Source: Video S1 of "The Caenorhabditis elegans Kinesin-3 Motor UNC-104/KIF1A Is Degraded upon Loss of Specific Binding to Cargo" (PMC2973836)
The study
The authors ask what happens to UNC-104, a motor that carries synaptic vesicle cargo from the neuronal cell body towards synapses, and how its cargo binding relates to its levels. They compare wild-type worms with unc-104 mutants altered in the lipid-binding PH domain.

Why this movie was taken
It is the wild-type example in a set of cargo transport movies in several genotypes. GFP::RAB-3, a synaptic vesicle marker (white on black), is expressed in the mechanosensory neurons; the anterior ones were imaged in live young adult hermaphrodites immobilised with levamisole. Single panel, spinning disk confocal, 100x objective, stated rate 6-7 frames per second. For flux analysis the authors used 15-20 µm of axon, 15-25 µm from the cell body. No clock or scale bar is printed, and which side faces the cell body is not marked. The file repeats many frames (1246 frames, about 367 distinct).

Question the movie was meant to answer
Do GFP::RAB-3 particles move along the axon in a wild-type neuron, and if so in which directions, how many and how fast?

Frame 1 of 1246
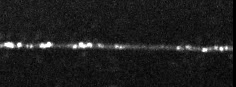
The axon of a living touch receptor neuron crosses the field, carrying synaptic vesicle cargo marked by GFP::RAB-3, a small GTPase that sits on vesicle membranes. Vesicle precursors are made in the cell body and must reach distant synapses. From other work, UNC-104 grips their lipids partly through its PH domain and walks toward microtubule plus ends, which point away from the cell body in these axons, while dynein pulls the other way. A carrier's direction and pauses therefore reflect which motors are attached and active. This wild-type neuron sets the normal traffic against which PH-domain mutants, whose motor should hold cargo less well, can be compared.

At this moment the cargo is spread unevenly. Several large, merged clusters alternate with small, dim puncta, and one long stretch holds only a faint continuous signal, probably soluble GFP::RAB-3 plus carriers too small or crowded to resolve. The clusters are probably groups of stalled or paused vesicles, and the small puncta are better candidates for single moving carriers. The brightest clusters saturate, so their vesicle content cannot be judged. A single frame cannot show which particles are moving, and without a marked cell body, direction cannot yet be called anterograde or retrograde.

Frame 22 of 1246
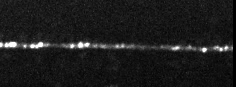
Several cargo carriers make a directed run along one stretch of the axon, and they do not all start at once. Over about one second at the stated rate, the bright round particle nearest the middle cluster barely moves at first, then travels steadily toward the end holding the largest cluster. The smaller particles ahead of it shift the same way, and another bright particle joins that largest cluster. The middle cluster's brightest member and the bright spot near the opposite end stay almost fixed, so drift of the whole worm cannot explain this.

The shared direction probably means the same motor type, UNC-104 or dynein, dominates on these carriers; the unmarked cell body leaves open which. The late start looks like a pause ending, perhaps as motors engage or a blocked track clears. Bright cargo is therefore not necessarily stalled, which weakens my first guess. Elsewhere, dim puncta change too quickly to track securely.

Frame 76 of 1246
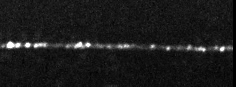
The axon's vesicle clusters are loose, exchanging groups rather than permanent aggregates. Over roughly two to three seconds, the group next to the largest cluster draws together, then a bright carrier separates and advances toward that cluster, with a smaller one ahead of it. The largest cluster itself compacts and then resolves into two parts, while the middle cluster's brightest members stay put. Stopping and leaving therefore coexist within micrometres, probably because each carrier engages its own motors at its own time. On the far side of the middle cluster, a dim carrier leaves the side of a small held spot and runs the same way along the faint stretch. Small single carriers therefore move too, and this one is easy to follow because few others surround it.

Traffic is probably not all one-way. The particle at the field edge seems to move inward to join the largest cluster, and a dimmer particle beside the middle cluster also shifts in that direction, opposite to the departing carrier. This would fit UNC-104 and dynein both being active, but these two tracks are short and crowded. The bright spot toward the opposite end remains anchored.

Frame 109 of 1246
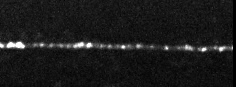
The axon's largest vesicle cluster behaves like a bottleneck with through-traffic: it loses a bright part from its far side while new cargo arrives at its near side. Over roughly one to two seconds the cluster elongates, and its leading part separates and moves toward the field edge. The bright carrier closes the gap behind it and slows on contact. The smaller particle it had been preceding lingers at first, then pulls away from its diffuse group and catches up. A brighter particle later heads the same way behind them.

The shared direction suggests one motor type dominates here, but whether it is UNC-104 or dynein remains open. Slowing at the cluster probably reflects crowding or a local obstacle. This clear outward flow does not strengthen my earlier hint of inward traffic from that edge. On the other side of the middle cluster, which stays anchored, the dim carrier on the faint stretch keeps running the same way without a visible stop. A dim group farther ahead spreads and gathers with no secure net direction. Outward runs therefore span much of the visible axon rather than starting only at the largest cluster.

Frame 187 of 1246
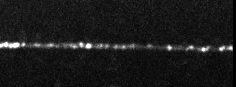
The largest vesicle cluster keeps turning over while anchored cargo elsewhere in the axon stays put. Over roughly three to four seconds, it first loosens into separate rounded groups, with its inner group edging back toward the middle of the axon. They then draw together again, and the inner side retreats toward the field edge. The brief backward step probably reflects a short tug between UNC-104 and dynein or slack in a tether, because it is too small to count as a reverse run. The later shift fits the earlier outward flow. A small particle ends up just behind the cluster, either a new arrival or one left behind.

The middle cluster's brightest member holds its place while its companions dim and disperse, so its anchoring appears local to that cargo rather than a block to all traffic. Two bright spots near the opposite end also barely move, although one briefly looks double, as if a second carrier had paused beside it or passed. Bright cargo now appears at that far edge, but its direction is unresolved.

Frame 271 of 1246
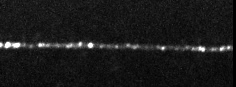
Cargo beside the largest vesicle cluster now travels against the earlier outward flow, strengthening the case for two-way traffic. Over roughly three to four seconds, the small particle just behind that cluster separates from it, moves inward along the axon, then slows and stops at a dim group. A second dim particle then comes outward from farther along the axon and joins the same group, so its brightening reflects arrivals from both sides. This would fit opposing motors acting on separate carriers that stop at one place, although identities can no longer be told apart once they meet. Which run is UNC-104's remains open.

The largest cluster only rocks, its inner group edging inward and back before a gap opens, so most of its cargo stays held. The middle cluster's brightest member elongates and becomes round again almost in place, probably as another carrier overlaps it. I called both bright spots toward the opposite end anchored, but one now shifts toward the middle early on, hesitates and ends dimmer, perhaps by shedding a carrier or leaving focus. Its neighbour hardly moves, so holding is local and reversible.

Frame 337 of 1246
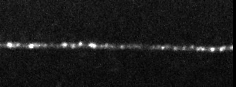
The largest vesicle cluster now splits, and its parts leave in opposite directions, the clearest two-way traffic so far. Over roughly three seconds, its outer bright group drifts toward the nearby field edge and out of view. Its inner group instead advances toward the middle of the axon, holding for about a second midway and moving on faster once a companion that had merged with it falls behind. Opposite runs from one place cannot come from worm drift, so UNC-104 and dynein are probably each driving one group. Which is which remains unknown. The site I called a bottleneck held cargo only temporarily, and other particles occupy the stretch by the end.

Farther inward, a carrier leaves the dim group where cargo had met from both sides and runs the same way toward the middle cluster. It passes a dim spot on the way and keeps a nearly constant pace, so a site that stops carriers also releases them. The middle cluster's brightest member dims and partly recovers, probably as overlapping carriers come and go. The small spot beside it stays fixed throughout.

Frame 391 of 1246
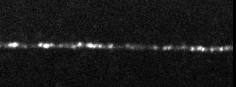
A bright vesicle group near the former largest-cluster site keeps moving inward along the axon, showing that inward runs recur. Over roughly two to three seconds it creeps forward, nearly stalls, then speeds up and opens into a bright core with smaller particles ahead and behind. This stop-and-go probably reflects changes in how many motors engage, or crowding that briefly holds the group. The small particles could have been shed, or could be separate carriers passing; at least some of the group's brightness therefore comes from several overlapping carriers.

Ahead of it, the carrier that had left the dim group keeps running inward, brightens briefly as it overlaps a dim particle, and merges with the fixed spot beside the middle cluster. Dim cargo then appears on the far side of that spot, so the carrier probably passes it without a long stop. The fixed spot stays put while the cluster elongates.

Beyond the middle cluster, dim particles go the other way: one leaves the far-end group and runs outward until it joins a held spot, and by the end another departs from that spot in the same direction. Opposed runs therefore occur along much of the axon, still unassigned to UNC-104 or dynein.

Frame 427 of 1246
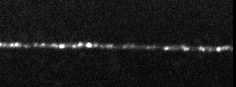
The bright carrier that had begun an inward run keeps going for roughly one to two seconds, slowing midway and then lurching forward at the end, so stepping is probably sustained even as motor engagement varies. Its core stays compact while the companion behind hardly advances and the dim particle ahead is lost beside it. This supports separate carriers overlapping rather than one large cargo. The fixed spot near the middle cluster still does not move, so the run is not worm drift.

In the middle cluster, the second bright member edges back toward its brightest partner and the two become one round spot, a move opposite to the approaching carrier. Toward the far end, a carrier runs toward the middle. Closer to the edge, the outermost held spot shifts slightly inward while a particle on its inner side moves out to meet it, and they become one bright spot with only dim cargo left at the old place. The outermost holding site has thus moved and changed its contents, so even cargo that looked anchored can be replaced. UNC-104 and dynein therefore probably both act along this stretch, still unassigned. At the other end, the bright group rocks, then dims and splits, suggesting it too is loosely held.

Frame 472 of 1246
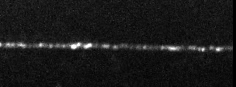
The bright carrier draws up beside the fixed spot at the middle cluster, and its inward run slows to a near-stop there. Over roughly two seconds it covers most of the distance early and then creeps, while the fixed spot hardly moves. It broadens midway and becomes compact again, probably as a small neighbouring particle overlaps or joins it. Slowing at held cargo could reflect crowding or a local track obstacle, or motors letting go; in a worm motor neuron, most pauses of vesicle precursors occur where a microtubule ends (PMC7873188).

At the end, the middle cluster's brightest member stretches toward the newcomer, which hints that a companion is leaving or emerging from overlap.

Toward the far end, a second carrier moves steadily toward the middle, opposite to the first, until it blends with a held spot into one elongated patch. Opposed runs slowing at held vesicles strengthen two-way traffic, with UNC-104 and dynein still unassigned. The outermost bright spot keeps its new place throughout.

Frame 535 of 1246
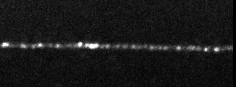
The inward-running carrier passes the fixed spot and moves into the middle cluster, so its near-stop was a pause. Over roughly three seconds it first creeps until the two overlap, then speeds up, pulls clear and merges with the cluster. The fixed spot reappears in the same place, so it neither travels with the carrier nor blocks it. The two sit slightly offset across the axon, perhaps because they use different microtubules or because the fixed vesicles are tethered to one side. The slow approach could reflect crowding, and the later speed fuller motor engagement. The cluster stretches as it receives the carrier, extending ahead of it.

Beyond the cluster, a much dimmer particle runs the same way at a steady pace across the faint stretch, so inward movement does not depend on a bright load. Toward the far end, the elongated patch separates: one part continues toward the middle and dims, while the other shifts toward the far edge, then stops. Its cargo was thus only loosely held, and opposite runs again share one stretch. The outermost spot stays anchored. UNC-104 and dynein remain unassigned.

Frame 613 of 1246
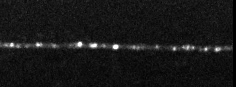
The inward-running carrier most likely passes through the middle cluster and leaves its far side, so the cluster is a waypoint on its run. Over roughly three to four seconds, its bright core pulls clear, slows for about a second, then speeds up again as a compact round particle. It emerges nearly as bright as the carrier that went in, while the cluster's own signal returns to about its earlier level. This favours passage of one load over release of vesicles held there, although overlap could hide an exchange of some cargo. The stop-and-go again suggests changing motor engagement or local crowding.

Behind it, dimmer vesicles split and regroup where the cluster sits, so the stopping site keeps cargo after the carrier has gone. The spot beside it and two spots near the far end stay fixed throughout, ruling out worm drift.

Ahead of the core, the dim particle keeps running toward the far end and meets another dim particle coming back toward the middle. They overlap, then signal leaves the meeting point in both directions at similar speeds, most simply because the two pass each other. UNC-104 and dynein remain unassigned.

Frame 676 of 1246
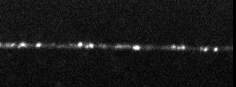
The bright core, now clear of the middle cluster, runs toward the far end for roughly three seconds without a visible stop. It advances by similar amounts throughout and stays compact, as expected if one motor type remains in control and the load travels as a unit, although several carriers could be moving together. The fixed spot and the two spots near the far end hold still, so the vesicles move along the axon rather than with it. Dim cargo changes behind the core, but its direction is not secure.

Ahead, the dim particle keeps running the same way until it blends into the far-end group, while that group shifts toward the middle to meet it. This convergence is further evidence for opposing motors on one stretch. At the near edge, a new carrier enters and moves inward, overlapping cargo already there, so supply of inward-running vesicles continues. UNC-104 and dynein remain unassigned. The middle cluster's remaining cargo splits and regroups almost in place, supporting a favoured stopping site.

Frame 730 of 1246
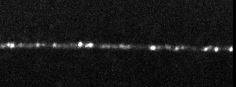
Carriers going the same way along this axon run at different speeds, so each one's pace is probably set by its own motors and load. Over roughly two to three seconds, the bright core slows briefly, then resumes a steady run toward the far end. Near the opposite edge, a smaller particle moves the same way nearly twice as fast. It overlaps the bright spot ahead and apparently pulls clear on its far side, leaving cargo in place, so it most likely passes a paused carrier, though the two could have swapped identities.

The far-end group separates three ways: a dim particle runs back until it meets the core, another continues toward the far edge, and a third stays put. The earlier convergence therefore involved different carriers passing rather than the whole group shifting. Opposite runs and holding within one group support independent control by UNC-104 and dynein, still unassigned. The spot beside the middle cluster stays fixed. Bright cargo appears at the far edge, its direction unclear.

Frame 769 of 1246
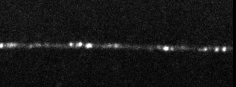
The axon again carries opposed traffic on one stretch, and carriers can pass each other without either run being stopped. Over roughly two seconds the bright core hesitates, then runs steadily toward the far end. A dim particle ahead comes back to overlap it, and dim cargo then appears behind it, most likely the same vesicles having passed, though the core could have shed some. Farther back, a diffuse group gathers into a compact particle that moves the opposite way, toward the middle cluster. The bright cargo at the far edge also heads inward, settling its direction; it slows as it nears the anchored spots there.

The small, fast particle from the near side speeds up, then stops abruptly just short of the fixed spot beside the middle cluster. The bright core had also slowed there, although another carrier seems to have gone by with little delay. The site may therefore hinder some carriers but not others, as expected from crowding or from a microtubule end that affects only vesicles on that track. At the near edge, a bright carrier leaves its group outward. Independent engagement of UNC-104 and dynein fits this, but directions remain unassigned.

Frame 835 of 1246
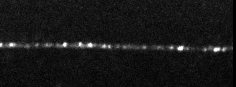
The bright core stops after its long run, so a sustained run can give way to a pause without reversing. Over roughly three seconds it passes a dim particle, then almost halts beside another just ahead and only creeps forward for the rest of the interval. The stall probably reflects crowding or fewer engaged motors. Behind it, dim vesicles part company: one backs toward the middle cluster, one holds its place, and the particle just passed lingers and then appears to turn and follow. That last move hints at a switch between UNC-104 and dynein, if it is one carrier throughout.

A clearer candidate lies on the near side of the fixed spot, where the halted particle gradually backs away and brightens, unless it has exchanged identity with a neighbour. Its reversal would make the site more than a simple delay. In a worm motor neuron, such reversals are uncommon, following about one in twenty vesicle arrivals at microtubule ends (PMC7873188). The middle cluster stretches, briefly splits and regroups, while a diffuse group drifts toward it. The fixed spot and the far-end spots hold, excluding worm drift; motor directions remain unassigned.

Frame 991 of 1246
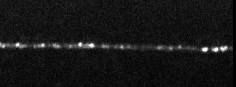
The bright core stays stalled and then completes its run to the held cargo at the far end. Over roughly seven seconds it is almost motionless for about half the time, then advances by similar, unbroken amounts until it overlaps a dim held particle short of the outermost spot. A steady run after a full stop probably reflects motors re-engaging or a local hindrance clearing.

Meanwhile another carrier enters from the far edge, heads inward and slows just beyond the outermost spot, so opposed carriers converge on one holding region. The outermost spot shrinks as dim cargo appears on its inner side, perhaps a shed companion.

Near the fixed spot, the particle suspected of reversing keeps backing toward the near edge, which strengthens the case for a sustained reversal. It separates into two parts that rejoin. A small carrier then continues outward at once, while the brighter remainder holds for about three seconds before backing farther. One bright spot thus probably contains several carriers with their own motors, although some of these could be neighbours in passing. Late on, a further carrier leaves the fixed spot's near side outward, while the spot itself keeps its place. The middle cluster's brightest member also holds, and UNC-104 and dynein remain unassigned.

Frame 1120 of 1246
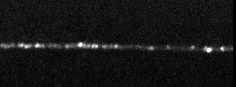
The bright core runs through the far-end holding region and apparently leaves the field, so held vesicles there delay it without ending its run. Over roughly six seconds it advances steadily, merges with the outermost spot and pauses for about a second. It then overlaps the earlier entrant's resting place just beyond and exits at the far edge. Dim cargo remains where it overlapped the inner held particle, and bright cargo remains at the outermost spot, so it probably passed held vesicles without towing them, though crowding allows an identity swap.

Shortly after the core has cleared it, the cargo at the outermost spot moves off toward the middle and its place empties, while fainter cargo stays where the entrant had stopped. Long-held vesicles may have been released, or exchanged during the crowded passage. Either way, this departure is opposite to the core's exit, as expected from independent control by UNC-104 and dynein, still unassigned. On the faint stretch, a dim particle runs outward to join a held one, and the pair then separates in opposite directions.

The suspected reversing particle backs up slightly farther, then holds almost still, so its backward run has paused. The spot beside the middle cluster keeps its place, while that cluster's brightest member dims.

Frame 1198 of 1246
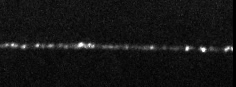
The bright cargo now inside the far-end holding region breaks up, so it was several carriers travelling together or overlapping. Over roughly three to four seconds it reaches the dim held particle there and broadens. A smaller particle then emerges from its inner side, runs toward the middle with increasing speed and halts where a dim particle had been lingering, leaving one brighter spot. The remaining cargo only creeps the same way, and a dim companion stays beside it. Separate motor engagement on each carrier would explain this; release of the held particle or shedding of part of one load is also possible. The stop beside slower cargo again fits crowding or a local obstacle.

The fainter cargo left near the far edge, where the earlier entrant had stopped, divides, and its signal gathers slightly farther out, so that stop is also temporary. The spot beside the middle cluster stays fixed, ruling out worm drift, while that cluster's brightest member edges toward it and dims.

Nearer the opposite edge, the suspected reversing particle rests almost in place. A dim carrier overlaps it and apparently emerges on the inner side, then runs on before slowing short of the fixed spot. Held and moving vesicles again share one stretch, with UNC-104 and dynein unassigned.

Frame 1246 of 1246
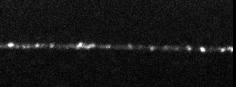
The axon ends the movie still sorting cargo by brief stops and restarts rather than one-way flow. Over roughly two seconds, vesicles near the near edge spread and dim, then build into one brighter, compact spot as a neighbouring particle fades. Arrivals from outside the field or from that neighbour could supply it, but crowding hides their paths. Farther in, the dim inward carrier runs on and slows as it comes up to the fixed spot beside the middle cluster, another approach that loses speed there.

Toward the far end, the spot formed when a carrier halted beside a dim particle elongates, dims and only partly re-forms, so this meeting was temporary. The bright cargo it came from hardly moves, while at the far edge one part separates and edges inward. The brightest member of the middle cluster also holds, so these changes are local.

Overall, wild-type GFP::RAB-3 carriers run both ways, with pauses and likely reversals, as expected if UNC-104 and dynein engage independently. Without a marked cell body or scale, the movie alone cannot assign each motor's direction or give absolute speeds, and crowding prevents a reliable count.

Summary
In this wild-type axon, vesicle carriers marked by GFP::RAB-3 run, pause and regroup. Known work has UNC-104 driving them toward synapses and dynein back. Times assume about 6.5 distinct frames per second, giving roughly 56 s in all.

- 0-12 s: Loose clusters exchange carriers, mostly outward at first, while some vesicles stay in place.
- About 12-15 s: The largest cluster splits and its parts leave in opposite directions.
- About 14-50 s: The inner part runs along almost the whole visible axon. It slows beside the fixed spot, most likely passes through the middle cluster at about 24 s, stalls for five to six seconds from about 36 s, then restarts and apparently exits at the far edge. Dimmer cargo passes it the other way.
- About 35-45 s: Another particle stops near the fixed spot and probably reverses.
- About 49-56 s: The outermost held cargo moves inward, and the bright cargo breaks up.

The fixed spot stays put throughout, so these runs are not worm drift. Total signal falls by about two fifths, so slow dimming of held cargo may be bleaching rather than loss. Probably each carrier's own motors, together with crowding, set its movement.

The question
The movie answers this partly. Particles clearly move, and in both directions. Frames 271-337 show opposite departures from one cluster, frames 301-1095 follow one bright carrier's long run, and dim particles appear to cross near frame 590. Other work also finds GFP::RAB-3 moving both ways in touch neurons (PMC4199485). Anterograde and retrograde cannot be assigned because the cell body is unmarked.

Number is unresolved: many carriers moved each way, but merging and identity swaps prevent a reliable flux count. Speed is only relative. The bright carrier crossed about nine tenths of the visible axon in roughly 36 s, stall included, and covered about 2-4% of it per second when running. One small particle moved nearly twice as fast (676-730).

The companion unc-104(e1265) movie looks very different: most puncta hold still and only a few run. After about 3 s the pattern along the axon correlates 0.88 with itself there, against 0.34 here and 0.74 in e1265(tb120). That fits weaker motor-cargo coupling, since the e1265 protein binds PI(4,5)P2 less well (PMC9005198), but it is one movie per genotype.

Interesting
1. Stopping sites may outlast their cargo. The middle cluster's site stays occupied throughout, and its signal is about the same before and after the bright carrier passes, while dimmer vesicles come and go. Local tethers, actin-rich regions (PMC6823667), microtubule ends or a nascent release site could hold vesicles. Recurrence is fairly sure; the cause is a guess. Test by bleaching the site and following refilling, with labelled actin, microtubule ends and active-zone proteins.

2. Carriers slow beside fixed vesicles, then pass or possibly reverse. Frames 427-535 show slowing and passage; 769-991 suggest reversal; 337-391 suggest passage with little delay. In a motor neuron, vesicles cross about three quarters of microtubule ends without pausing and reverse after only about 5% of arrivals (PMC7873188), so a mix is expected if an end lies here. Slowing is fairly sure, reversal moderately. Test by photoactivating single carriers and comparing pauses at and away from held cargo, with dynein reduced.

3. Bright cargo may be several carriers travelling together. Splitting at 835-991 and 1120-1198 fits this, but one load could shed parts, and overlap can mimic it. Confidence is moderate. Test with sparse two-colour vesicle labelling and electron microscopy, asking whether co-travel changes speed or run length.

